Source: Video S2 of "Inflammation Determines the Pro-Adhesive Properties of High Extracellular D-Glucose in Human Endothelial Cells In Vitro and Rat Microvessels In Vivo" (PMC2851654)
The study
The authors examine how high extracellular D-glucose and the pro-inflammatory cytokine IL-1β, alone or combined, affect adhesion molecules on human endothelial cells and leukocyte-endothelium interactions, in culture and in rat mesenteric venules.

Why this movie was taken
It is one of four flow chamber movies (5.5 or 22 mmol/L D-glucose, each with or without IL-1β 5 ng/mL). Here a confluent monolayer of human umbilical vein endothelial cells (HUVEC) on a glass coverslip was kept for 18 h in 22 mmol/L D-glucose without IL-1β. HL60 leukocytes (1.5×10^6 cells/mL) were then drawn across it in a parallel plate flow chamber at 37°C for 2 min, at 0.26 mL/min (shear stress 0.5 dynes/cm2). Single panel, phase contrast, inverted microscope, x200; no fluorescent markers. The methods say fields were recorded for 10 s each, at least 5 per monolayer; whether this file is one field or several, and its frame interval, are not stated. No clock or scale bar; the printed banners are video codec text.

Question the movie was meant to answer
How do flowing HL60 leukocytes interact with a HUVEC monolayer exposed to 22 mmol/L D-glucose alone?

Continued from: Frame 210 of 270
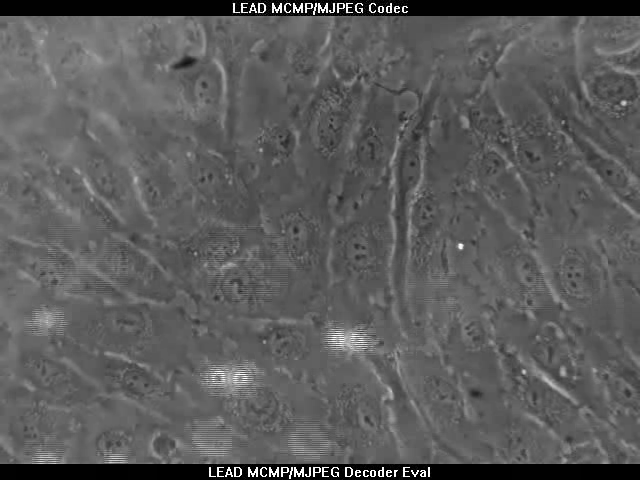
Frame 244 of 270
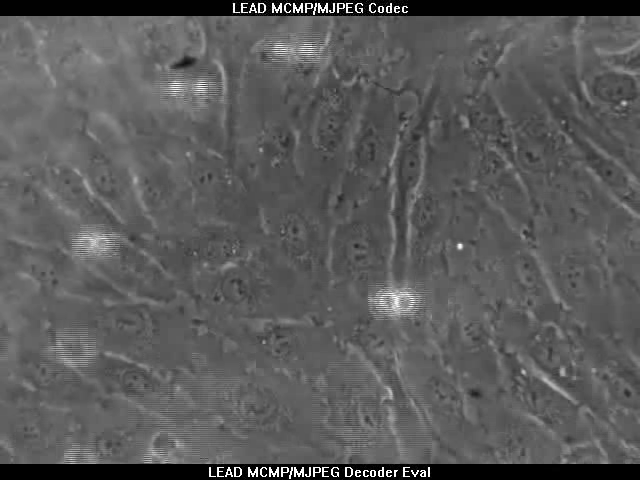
The HL60 supply over the high-glucose HUVEC has picked up, giving more near-wall passages, and the endothelium still captures none. The leukocytes seen at the last note have all left.

Two sharp cells crossed the paired central borders on nearly the same path, one about a quarter faster. Each covered at least as much distance per frame while crossing as afterwards, so junctional bonds added no measurable drag. A third passed over the lower border continuation without losing pace, and a fourth crossed the opposite side of the monolayer freely. The sharp cell now on the lower end of the borders arrived at ordinary near-wall speed.

A loose group of hazy, widely doubled HL60 images appeared and was gone by the next sample. These cells were probably higher in the flow, so they test adhesion poorly.

The monolayer stays confluent. The renewed traffic fits little functional E-selectin, though tethers shorter than the sampling could be missed.

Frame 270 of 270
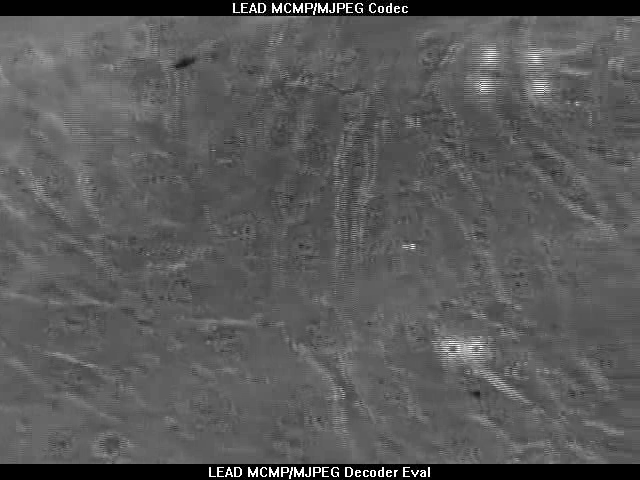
The high-glucose HUVEC let this last group of HL60 cells go as well, so no sharp leukocyte arrested in this field during the movie. One cell crossed the central borders, another their lower continuation, and both went on to near the exit no slower than before crossing. A third passed close to the round body near the exit, which kept no new cell.

At the end the whole monolayer, borders and round body included, shifts together by more than two leukocyte widths and doubles like a moving object. Its cell pattern is preserved, so the field is being moved; the endothelium is not detaching or contracting, and HL60 speeds in this last frame are unreliable. Two small dark objects do not shift with it, so they are probably debris in the optics rather than anything attached to the endothelium, whereas the round body does belong to the monolayer.

Across this field, free transport without rolling or arrest suggests high glucose alone left too little functional E-selectin or other ligand for capture, though fleeting tethers and direct molecule levels were not measurable.

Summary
In inflamed vessels, endothelial E-selectin slows leukocytes into rolling, and VCAM-1 and ICAM-1 then support firm arrest. Here, high-glucose HUVEC allowed HL60 cells to pass without detectable capture. No clock is shown, so times are frame numbers; with ordinary video timing the movie lasts about 11 s.

About ten HL60 cells overlay the confluent monolayer at frame 1. Through frames 6–21, near-wall cells advanced steadily at roughly 400–600 µm/s (estimated by assuming cell size and video timing), consistent with free transport. Their shared double steps at regular intervals are missing recorded frames, not release from bonds. Defocused cells, probably higher in the shear flow, travelled several times faster. Leukocytes crossed the paired central endothelial borders without being held (frames 15–21), and their population turned over by frames 31–49.

Delivery was uneven: none over the field at frames 94–95, sparse near 108, heavier by 142, without sharp leukocytes at 176, then renewed at 210–244. None stayed. The endothelium remained confluent, with no visible contraction or detachment; its shift in the last frames was movement of the field. Little functional E-selectin, or too little HL60 ligand, would explain this behaviour.

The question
HL60 cells passed freely over HUVEC exposed to high glucose alone, with no clear rolling or new firm arrest. The movie answers clearly for sustained interactions in this field, but only partly for the wider question. Steady transport appears in frames 6–21, border crossings in 15–21, 49–74 and 244–270, and complete clearance at 94–95 and of sharp leukocytes again by 176. An arrested cell would have remained visible there.

The study's companion movies show what capture looks like in this chamber: with IL-1β many HL60 cells sit or roll on the HUVEC, one rolling at roughly a fortieth of the near-wall speed here, whereas at 5.5 mmol/L D-glucose without IL-1β they stream past much as they do here. These are single short recordings, so they cannot rule out a small glucose effect. Fleeting tethers, rare capture and attachments made before recording cannot be excluded, and adhesion molecule levels are invisible.

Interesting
1. Some near-wall HL60 cells travelled at only about 70–85% of their neighbours' speed, without pausing (frames 11, 49–74, 142, 187–210), and a few later quickened by a fifth to a quarter. Height above the wall or cell size probably explains this; a much smaller particle also drifted slowly and steadily (155–174). Weak drag is possible. Confidence is moderate. High-speed tracking with height measurement, selectin-blocking antibodies and size-matched inert beads would separate these.

2. Close HL60 pairs could change each other's speed: one follower closed on its leader, then slowed by about a quarter and fell back (22–26), and another pair nearly matched speeds once alongside (by 49), whereas others overtook freely (15, 51). Flow coupling is likely; a brief PSGL-1–L-selectin bond is possible if these cells express both. Confidence is low. Blocking PSGL-1 or L-selectin, or repeating with bead pairs, would test it.

3. A round body near the exit stayed attached throughout and shifted with the monolayer at frame 270. Its attachment is fairly certain, but its identity is not: it could be a leukocyte captured before recording, a rounded or dying endothelial cell, or a remnant. A captured leukocyte would qualify the "no arrest" reading. CD45, VE-cadherin and annexin V staining, plus imaging before perfusion, would tell.

